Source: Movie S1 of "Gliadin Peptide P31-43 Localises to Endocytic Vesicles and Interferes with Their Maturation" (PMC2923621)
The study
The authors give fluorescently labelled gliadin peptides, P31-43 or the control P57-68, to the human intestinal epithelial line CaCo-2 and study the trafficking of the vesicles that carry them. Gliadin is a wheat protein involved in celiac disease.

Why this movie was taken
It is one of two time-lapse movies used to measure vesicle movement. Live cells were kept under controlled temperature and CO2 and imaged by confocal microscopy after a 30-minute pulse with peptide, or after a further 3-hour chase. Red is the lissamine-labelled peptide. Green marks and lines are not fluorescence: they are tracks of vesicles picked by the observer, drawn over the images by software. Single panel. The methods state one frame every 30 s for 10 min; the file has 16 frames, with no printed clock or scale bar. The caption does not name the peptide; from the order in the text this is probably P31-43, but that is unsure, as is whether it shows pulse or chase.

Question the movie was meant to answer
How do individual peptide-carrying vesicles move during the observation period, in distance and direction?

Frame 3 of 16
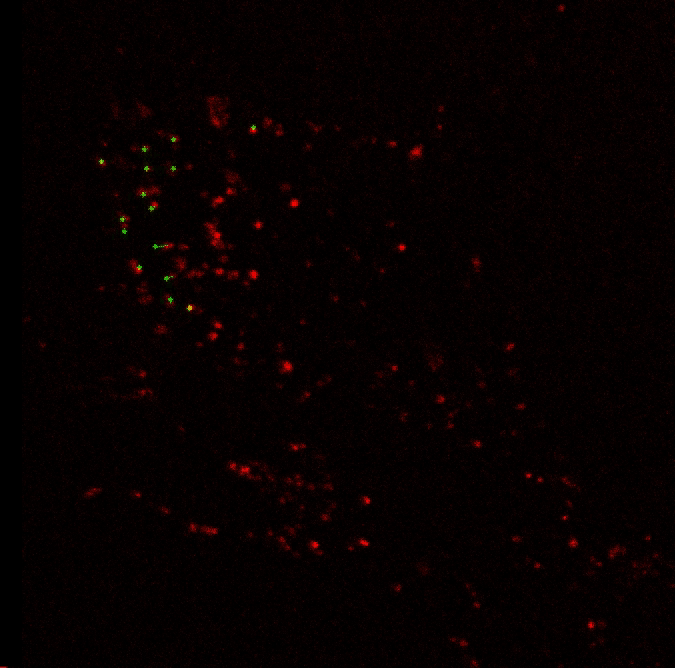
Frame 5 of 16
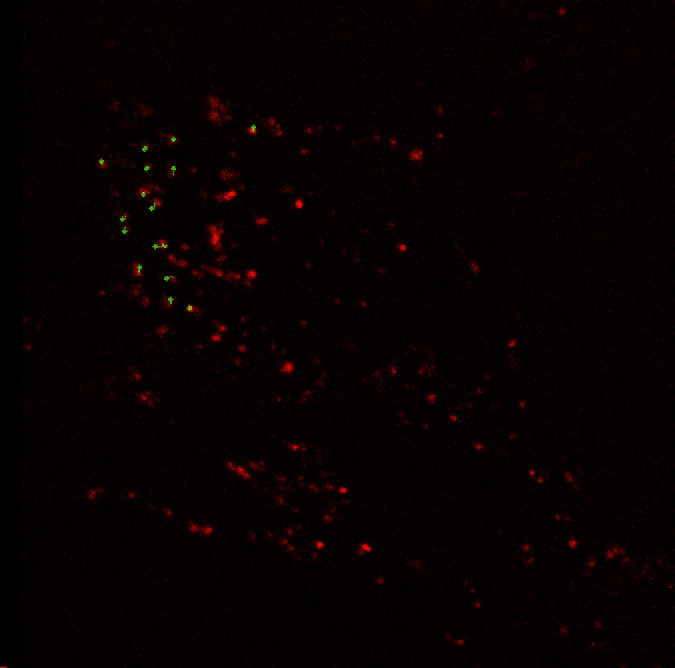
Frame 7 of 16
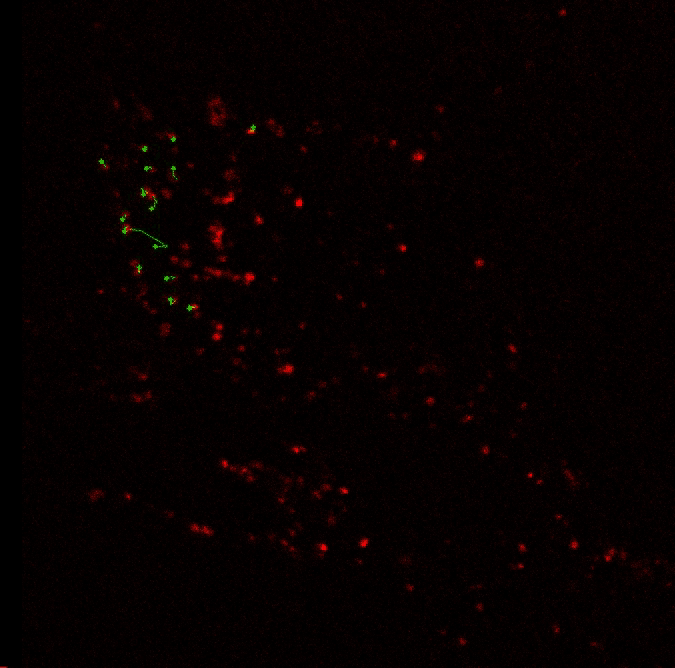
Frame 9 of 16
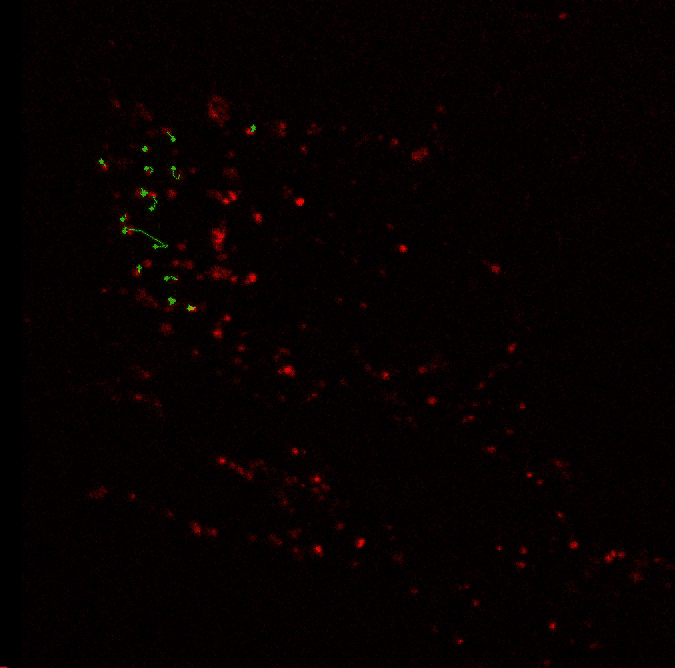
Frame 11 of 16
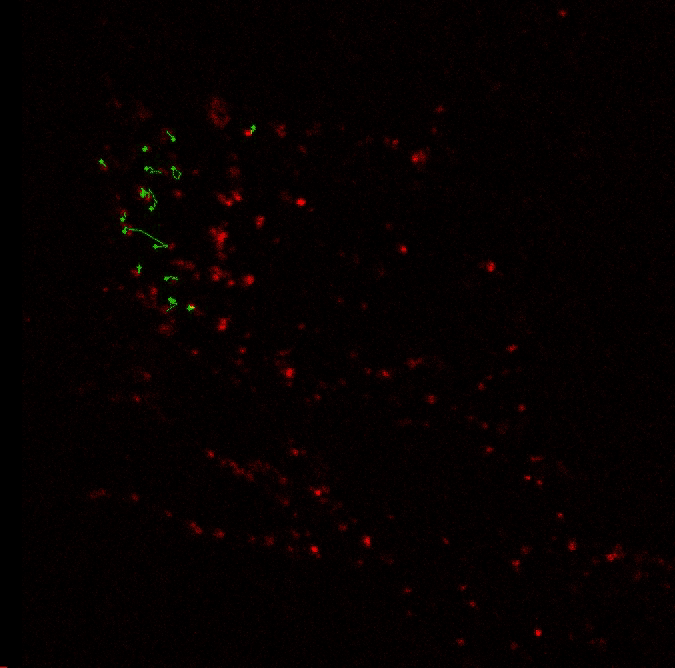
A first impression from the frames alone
One carrier makes two hops of nearly equal length on one heading, then creeps the same way. Seen: the vesicle is nearly still, hops about three widths between frames 4 and 5, sits through frames 5-7, hops almost the same distance on almost the same heading between frames 7 and 8, then mostly creeps that way to the end. Established: motors carry endosomes along microtubules in runs broken by pauses. Inference: it may stop at preferred sites, such as microtubule crossings or ER contacts, and later switch to a slower mode. Two equal hops could be chance, and identity across each hop is inferred from the emptied site and the similar brightness.

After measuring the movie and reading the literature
One vesicle hops twice, then drifts onward
One bright peptide-carrying vesicle in a gut cell sits still, jumps, sits still again, jumps a similar distance in the same direction, and then moves on by an uneven path; this looks like ordinary stop-and-go transport.

What could not be tested comes first: nothing in this movie labels microtubules, motors or ER, so the cause of the stops is open. What follows concerns one vesicle and two hops: 1 of 28 bright tracks in this movie, 0 of 12 in Movie S2.

The motion is real. Fitted positions show the bright vesicle nearly still in frames 2-4, 26.4 px away in frame 5, still again through frame 7, and another 29.6 px away in frame 8. The headings, 153 and 158 degrees, agree. It is very probably one vesicle: its light and width are kept over both hops, the site it left empties, and no nearby spot is half as bright. Neighbours move less than about 1 px on average at these steps.

Three measurements go against the description. First, the hops are similar rather than equal: the near-perfect match I obtained from one reference spot vanished when 14-101 neighbours were used, leaving 11-12%, and the dwell centres differ by 14% (ratio 0.86, bootstrap 0.79-0.94). Second, each hop is about five vesicle widths, not three. Third, the end phase is not a steady creep: the vesicle steps 10.7 px sideways, partly returns, pauses, and takes a small last step.

A match of this quality is easy to get by chance: 6-20% for random draws from broad run-length laws, and 9-12 of 21 pairs among other hops in this movie, a small pool with a narrow size range. With many vesicles to choose from, it needs no special stop sites.

The common heading is the more solid feature and suggests one track. Its fit to the neighbouring row is only loose: about 160 degrees on average, but 166-179 degrees in the frames around the hops.

In Movie S2, loose linking gave 5 of 30 hop-pause-hop chains within 30 degrees, no more than random headings would give, and the best look-alike could not be resolved.

The source paper reports mean speeds and says direction seems unaffected; this vesicle was not marked. The behaviour is known: early endosomes alternate rests with directed moves and change speed (PMC3167862), related vesicles have broad run lengths (PMC12937800), and endolysosomes can pause at microtubule crossings, though for about 6 s rather than the roughly 60 s seen here (PMC5482975). I judge this an ordinary example of stop-and-go transport. Preferred stops and a slower mode are not excluded, but two hops cannot support them.

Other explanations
1. Preferred stop sites (microtubule crossings, ER contacts): about 10%. For: endolysosomes pause at tight crossings (PMC5482975). Against or lacking: no label; no comparably bright vesicle uses either stop site before or after (mean 2-14 when the vesicle is absent); hop lengths not equal to measurement (ratio 0.86); two hops cannot show a spacing.
2. A true switch to a slower mode: about 5%, can coexist. For: no step over 11 px after frame 8. Against: the late path is a sideways step, partial return, pause and small step, not steady creep.
3. Identity swap: about 2%. Against: flux match, emptied sites, no other bright candidate. Not fully excluded without faster imaging.
4. Drift or cell shape change: under 1%. Neighbours move less than about 1 px on average at both hops.

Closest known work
Nearest: PMC3167862 (opened, passages). GFP-Rab5 early endosomes at 28 frames/s switch between runs and rests; most move little, a few make long fast moves linked by pauses or rate changes. Same: stop-and-go with long directed moves and slower segments. Differs: HeLaM/RPE cells, far faster imaging, no equal-hop claim. What is left as new: only a similar-length pair in one vesicle, which is within chance.
PMC12937800 (opened, passages): Rab6 and Rab5 vesicles run and pause; for Rab6, pauses random along microtubules, run lengths broad (mean 1.7 microns). Differs: cargo and time scale.
PMC5482975 (opened, passages): endolysosomes pause at tight microtubule crossings, about 6 s on average. Differs: microtubules imaged, pauses much shorter.
PMC8316374 (abstract only): ER tethering by SNX19 lowers endolysosome motility. PMC9845747 (abstract only): review of stop-and-go endosome motion.
PMC6050301 (same peptide, opened): no match for time-lapse, tracks or speed.

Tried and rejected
Drift, splice, saturation: not the cause. Identity swap: unlikely. The 1% equality from one reference spot: dropped, not reproduced with many neighbours. Close alignment with the row: weakened by per-frame angles. Automatic search for other cases: no secure second one; dim links change with search radius. A 29.2/27.2 px automatic pair at (218,323) is a link error where two vesicles come together. S2 look-alike failed on viewing. Crossing or ER explanation: cannot be tested here.

